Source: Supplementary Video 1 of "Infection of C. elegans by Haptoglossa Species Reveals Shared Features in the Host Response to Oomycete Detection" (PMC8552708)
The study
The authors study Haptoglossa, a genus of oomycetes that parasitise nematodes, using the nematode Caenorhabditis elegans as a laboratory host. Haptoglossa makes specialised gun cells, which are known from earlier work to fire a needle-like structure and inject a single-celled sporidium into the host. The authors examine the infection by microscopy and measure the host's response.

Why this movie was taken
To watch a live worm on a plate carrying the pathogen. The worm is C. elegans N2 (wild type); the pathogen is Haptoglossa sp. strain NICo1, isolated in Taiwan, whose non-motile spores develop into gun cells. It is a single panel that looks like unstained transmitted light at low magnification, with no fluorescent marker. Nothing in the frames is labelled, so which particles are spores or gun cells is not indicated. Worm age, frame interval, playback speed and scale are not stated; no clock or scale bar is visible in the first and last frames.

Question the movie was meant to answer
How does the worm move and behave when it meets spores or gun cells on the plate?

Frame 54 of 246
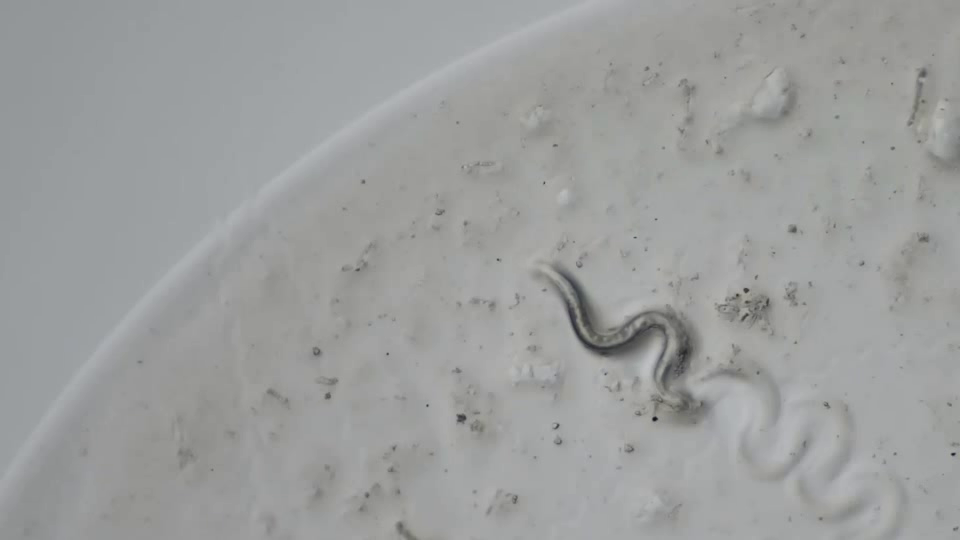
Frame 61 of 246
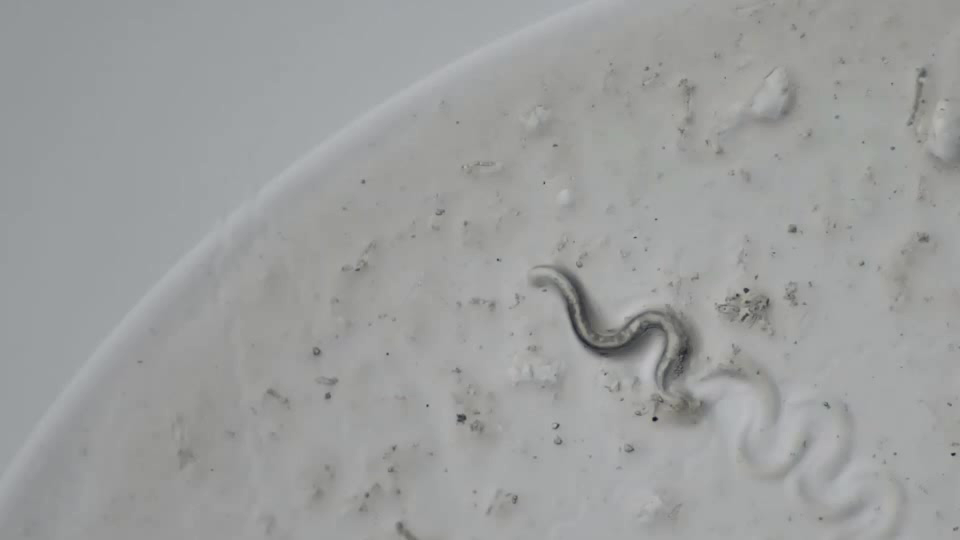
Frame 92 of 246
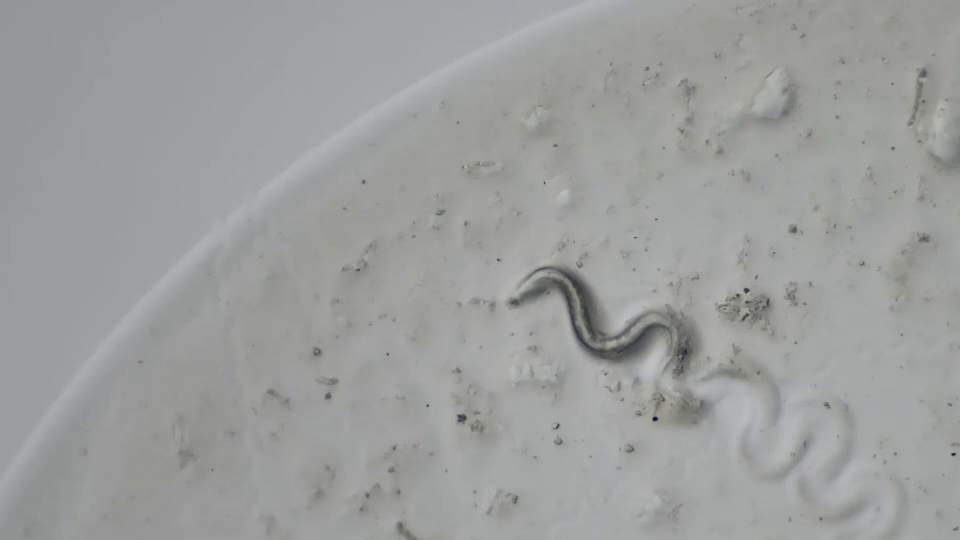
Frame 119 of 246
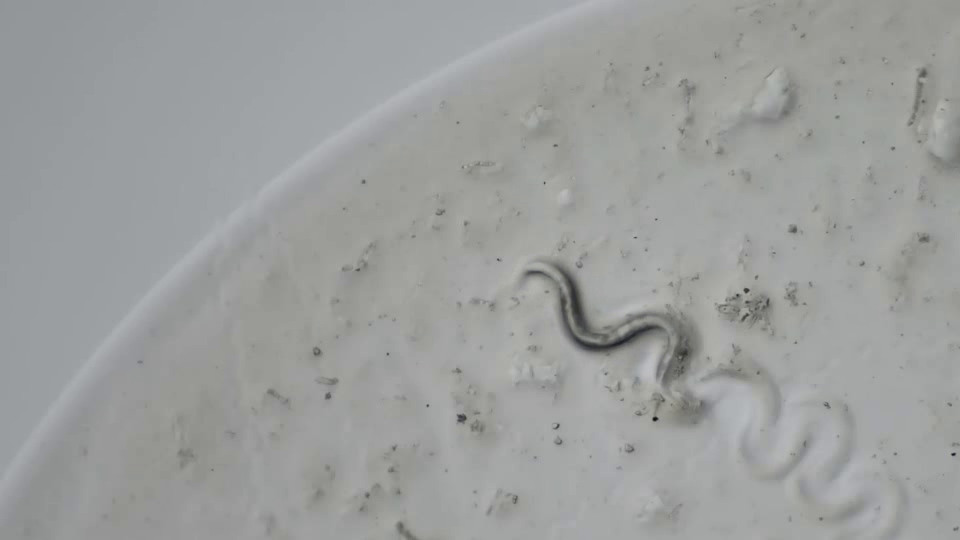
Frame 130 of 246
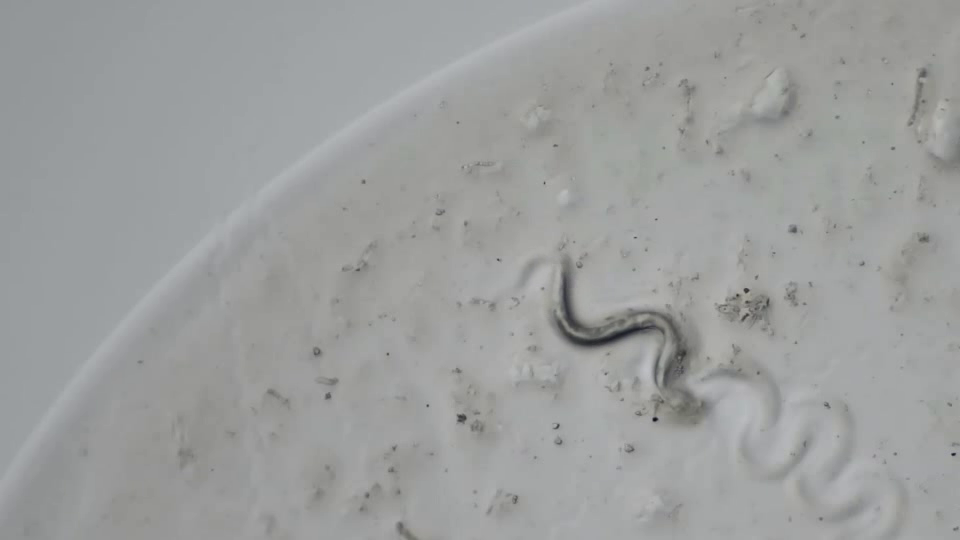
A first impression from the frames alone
Whole-body reversal after prolonged nose contact with one grain. The nose reaches the grain at about frame 80, creeps over it, and at about frame 106 head, trunk and tail reverse almost together, faster than the worm had crawled forward. From established knowledge, touch or chemical stimulation of the nose can trigger reversal through neurons such as ASH. The delay of more than twenty frames does not look like an instant touch reflex. It could mean slow chemical sensing, accumulating mechanical load, a late gun-cell event, or a spontaneous reversal (inference). The grain is not identified as Haptoglossa.

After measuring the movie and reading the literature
Worm backs off after nosing plate debris
In one event in one movie, a worm pushes its nose across a small cluster of particles, stops just short of a second clump and then backs away quickly, which is the "retraction" the authors themselves describe, and the movie cannot show what triggered it.

The cause of this reversal cannot be tested here: there is one reversal, in one worm, in one movie, with no bare-agar, bead or killed-pathogen control and no stated frame rate.

What is seen is clear. A worm crawling slowly forward brings its nose to a small curved particle cluster at about frames 76-80, covers it by about frame 90, and reverses at frame 105. Gut texture tracked along the body moves forward at 0.67-0.87 px per frame in frames 92-102. Braking starts at frame 103, motion stops at about frame 105 in the front half and 106 behind, and by frames 110-112 the worm backs at 1.6-2.6 px per frame. The background is quiet across the turn, so it is not a splice or drift.

Two points change the first reader's story. First, the nose does not stay on one grain. It passes over it and advances until its edge is 3-6 px from a second, darker clump, where the animal turns. That clump does not move and contact is not resolved, but its presence makes delay since the first grain an unsafe reaction time. Second, the first grain is about 5-6% of body length, several times a 10-um NICo1 gun cell on the inferred scale. It is a cluster or debris.

The argument that the delay is too long for touch fails. At an assumed 25-30 frames per second it is about one second. Standard assays accept reversals begun within three seconds (PMC2729924), and head-on collision makes worms reverse (PMC3145979). Slowing during contact does not show accumulating load, because the mid-body was just as slow before contact.

Evidence inside the movie points both ways. The nose crossed particle-free ground for about 75 frames without reversing, which weakly favours contact. But crossing the first grain, and passing a dot with the side of the head, brought no immediate reversal. The authors also chose this clip because it shows a retraction.

I favour an ordinary head-evoked reversal (about 50%), then a spontaneous one (28%), gun-cell firing (13%) and slow build-up (7%). Touch, chemistry and firing are all untested.

The source paper reports the event: animals 'retracted upon encountering oomycete spores, suggestive of such "firing" events', citing this video. Its lawn assay with a different strain found no avoidance. None of the figures viewed scores contacts. Only the numbers for this one event, the second clump and the caution about cause are added.

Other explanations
1. Spontaneous reversal near particles, about 28%. For: N2 reverse without stimulus (routinely counted, PMC7704257), debris is dense, no control exists, and the movie was selected. Against: abrupt, fast onset where the nose nears the second clump; no reversal in the particle-free frames 1-75. Not excluded.

2. Gun-cell firing (the authors' suggestion), about 13%. For: the strain makes gun cells, and the authors say worms retract on meeting spores, 'suggestive of firing'. Against: no firing, attachment or sporidium is resolved; a gun cell would be about 3 px. The paper says injection is seamless and occurs on all cuticle regions. Untested here.

3. Slow chemosensation or accumulating load, about 7%. For: continued forward motion during contact; mid-body speed falls from 1.14 (frames 68-78) to 0.67 (frames 92-102). Against: mid-body speed was already 0.69 in frames 47-62, before contact. The lawn assay with H. zoospora MBAo1 and its extract shows no avoidance (Fig. S5), but it uses a different strain and does not score single contacts.

4. Artefact (splice, frame repeat, drift), below 1%.

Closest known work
- PMC8552708 (opened; source, nearest): same movie, same retraction, firing suggested. It gives no latency and no inert-particle control for it.
- PMC3145979 (opened, passages read): head-on collision with an object causes reversal through ASH/FLP/OLQ/CEP. Same behaviour, eyelash instead of plate particles.
- PMC2729924 (opened, passages read): nose-touch reversals scored if begun within 3 s. Same behaviour; different stimulus.
- PMC3703451 (opened, passages read): head heat pulses make worms reverse, latency depends on strength. Different stimulus.
- PMC7704257 (opened, passages read): spontaneous reversals of N2 are counted routinely.
- PMC7809619 (opened, passages read): no lawn avoidance of Myzocytiopsis extract; no single-contact reversals in the passages read.
- Left as new: only descriptive numbers for 1 event and the second clump. My searches found no paper on contact-to-reversal delay with Haptoglossa; they cover open PubMed Central titles and abstracts only.

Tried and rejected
- Fixed-path tracking after about frame 110 in the trunk locked onto shadows and gave false positive speeds; later values come from a check and the kymograph. In a check the s = 120-155 window also weakens from frame 113 and is not used.
- The 109-114 mid-body median of +1.11 printed in a check is that same failed tracking, not forward motion.
- Dense optical flow lost the nose and posterior points, so reversal length was not measured.
- Grain centroids in frames 70-112 are contaminated by the worm; only before and after are used.
- No frame-rate metadata survive.
- Slowing as a sign of accumulating load was rejected: pre-contact speeds were equally low.

